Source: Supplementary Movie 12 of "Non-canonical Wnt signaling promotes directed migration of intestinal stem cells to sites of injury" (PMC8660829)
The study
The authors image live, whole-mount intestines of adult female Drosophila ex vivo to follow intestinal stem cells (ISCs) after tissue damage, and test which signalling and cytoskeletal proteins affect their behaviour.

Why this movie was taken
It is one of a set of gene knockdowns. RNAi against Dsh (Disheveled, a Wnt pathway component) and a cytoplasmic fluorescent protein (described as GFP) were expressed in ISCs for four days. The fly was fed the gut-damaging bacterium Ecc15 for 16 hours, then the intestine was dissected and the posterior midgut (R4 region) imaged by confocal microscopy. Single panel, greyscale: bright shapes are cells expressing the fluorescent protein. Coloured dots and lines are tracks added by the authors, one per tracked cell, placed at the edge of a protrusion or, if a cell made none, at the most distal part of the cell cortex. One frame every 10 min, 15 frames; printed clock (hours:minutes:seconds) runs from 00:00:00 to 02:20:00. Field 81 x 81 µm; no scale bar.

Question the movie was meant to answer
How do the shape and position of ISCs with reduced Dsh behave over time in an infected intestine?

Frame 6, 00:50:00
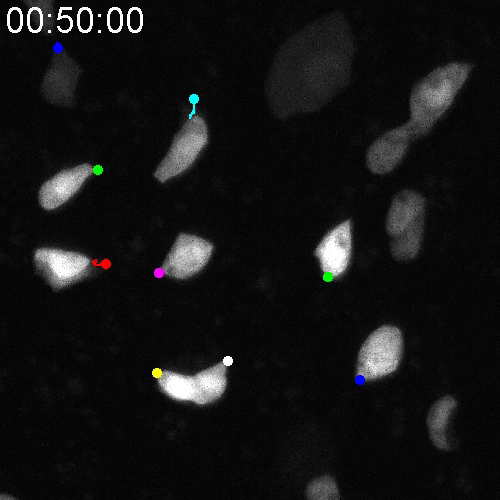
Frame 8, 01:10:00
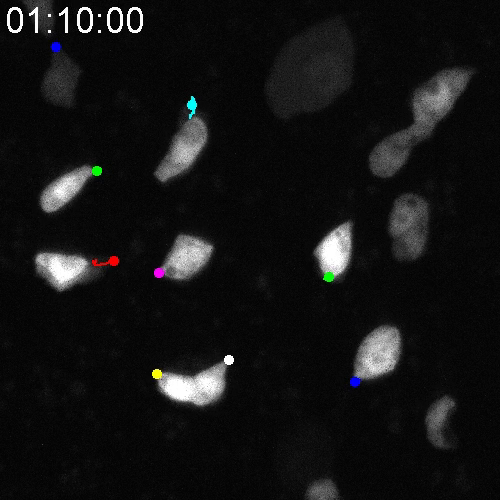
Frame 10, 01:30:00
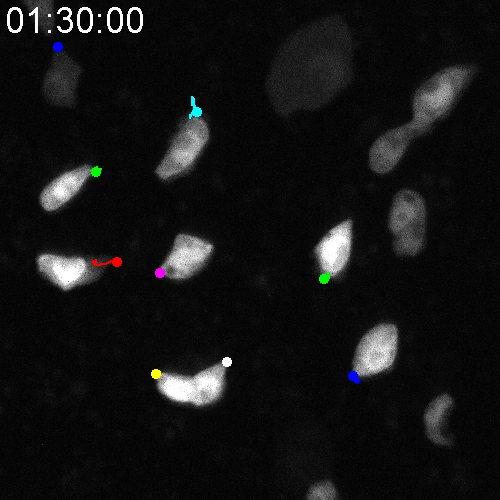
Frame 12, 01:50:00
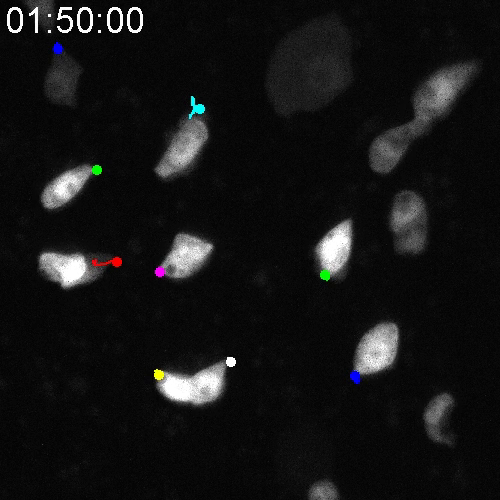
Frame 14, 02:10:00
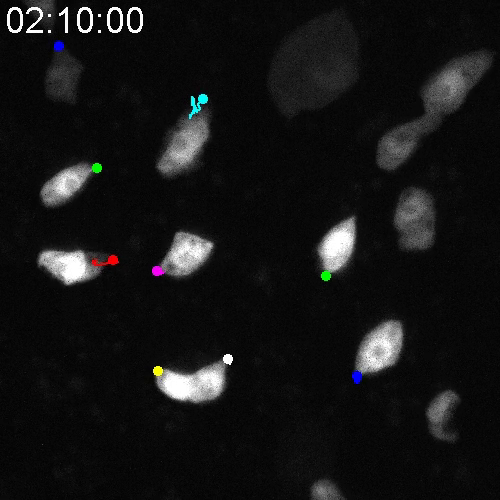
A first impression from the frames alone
The wedge ISC's lasting 'protrusion' may be a separate dim cell rather than an extension of the bright one. Seen: from about 00:50 a dim, broad zone appears ahead of the bright body. Instead of fading toward a tip, it becomes more sharply set off from the bright body and carries darker patches by 02:00-02:20. The bright mass shifts toward it while the zone stays put. Inference: a thin lamella could look dim because it is thin, but a lasting step in brightness also fits a weakly labelled daughter partly tucked under the ISC and uncovered by a change in depth or sliding. The clearest protrusion in the movie would then be a neighbour-contact event. This would change the reading of residual motility after Dsh knockdown.

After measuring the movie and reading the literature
Dim zone is probably a thin cell protrusion
In one gut stem cell with reduced Dsh, a faint patch pushes out over about 20 minutes and then brightens from the cell side, which fits a thin cell extension better than a hidden second cell, though no membrane or nuclear marker was present to decide.

The decisive tests, a membrane or nuclear marker and the z-stack, cannot be run on this one-channel movie, so whether the zone is one cell or two is inferred. All claims concern one cell.

A dim zone does appear to the right of the wedge-shaped stem cell from 00:50 and stays to the end. After drift correction its site starts near background (8.4 against about 7.5), reaches 37 by 01:00 and 83 by 02:20. Its faint outer contour moves about 1.6 um between 00:40 and 01:00, then holds still while the zone brightens. The saturated core meanwhile shifts about 1.9 um toward it.

Two parts of the first description do not hold well. The lower part fades steadily outward, and its contrast with the body falls: the zone/body ratio rises from 0.18 to 0.40. The body edge is only transiently steeper than before the zone formed. The fainter upper part does resemble a plateau late on, and its dark patches, beside the track overlay, are uncertain.

Other movies served as references. Two apparent dim neighbours in Movie 3 brighten in place: one is visible from the first frame with a fixed edge and flat profile; the other starts near background, and its measured edge moves inward. The wedge front moves outward and tapers. One protrusion in Movie 11, where the authors report protrusion without body movement, is also broad, dim and lasting, and it too brightens while its outer edge changes little. Its profile is nearly as flat as a neighbour's, so slope alone decides nothing. In Movie 2 cytoplasm far from nuclei is dimmer than near them; most isolated small nuclei cover about 13-18 um2, although smaller threshold fragments exist. The exposed zone is at most about 10 um2 and shows no nucleus; one hidden under the body is not excluded.

The simplest reading is a thin protrusion, later filled as the body creeps forward by less than the 3 um required for migration: about 70%. A separate cell is about 15% and depth drift about 13%; drift is real here, since most left and centre cells brighten while two on the right fade. The static late edge and the upper step are the best evidence for the rivals.

The paper draws body and zone as one outlined cell in Fig. 2A and plots about 20% residual protrusion formation after Dsh RNAi. Extended stem cell-daughter contacts are known after Ecc15. What remains is a caution about one cell, so interest is low.

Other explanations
1) Separate, weakly labelled daughter or neighbour partly under the ISC; about 15%. For: upper brightness step, static outer edge, and Movie 3 neighbour 2, which rises from 11.7 to 53.9 in place after starting near background. Against: neighbour 1 (34 to 130) holds its left edge at x 397-401 and has a flat profile; neighbour 2's measured edge moves inward (x 192 to 204), not outward; the wedge front moves outward and its profile is about 6-10 times steeper than neighbour 1's. The two neighbours are themselves judged separate by eye. A nucleus hidden under the bright body is not excluded.
2) A thin part of the same cell brought into the imaged depth by focus or tissue drift; about 13%. For: most left and centre cells brighten and two right-side cells fade; the passages of Methods read do not say whether frames are projections. Against: the low-level front moved outward in frames 5-7 while local xy drift was at most 0.3 px. It may add to the later brightening.
3) Overlay, compression or saturation artefact; about 2% for the zone, which is visible outside the overlay in luma. It may account for part of the 'dark patches'.

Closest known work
PMC8660829 (source, opened in part): the same event is outlined as one ISC and the residual Dsh RNAi protrusion rate is plotted; the neighbour reading is not raised in what I read. Nearest other paper opened: PMC5510897 (keyword passages): ISC-EB pairs form extended contacts after Ecc15, and weak esg>GFP EBs lie against strong esg>GFP cells (the latter in Sox21a/Connectin overexpression); it makes the rival plausible but I saw no neighbour scored as a protrusion. PMC6277200 (opened, keyword passages): live imaging with nuclear markers infers sibling contact from inter-nuclear distance and notes signal bleed-over between colliding cells. PMC9578704 and PMC8546075: search results only, not opened. Left as new: only an untested caution about scoring protrusions from one cytoplasmic channel.

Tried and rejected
Integrated intensity of body plus zone to detect added material: not informative, as most neighbouring cells also brightened and the body saturates. Upper-zone fixed ROI before drift correction: misleading in frames 13-15 because of a 3-4 px vertical shift. Texture as evidence of a nucleus: confounded by edges and overlay bleed. Profile slope as sole test of one versus two cells: rejected, since the Klar protrusion is nearly as flat as the Movie 3 neighbour. 'Starts at background' as sole test: rejected, since one of two Movie 3 neighbours does too. Red-dot position: set by hand, not relied on.

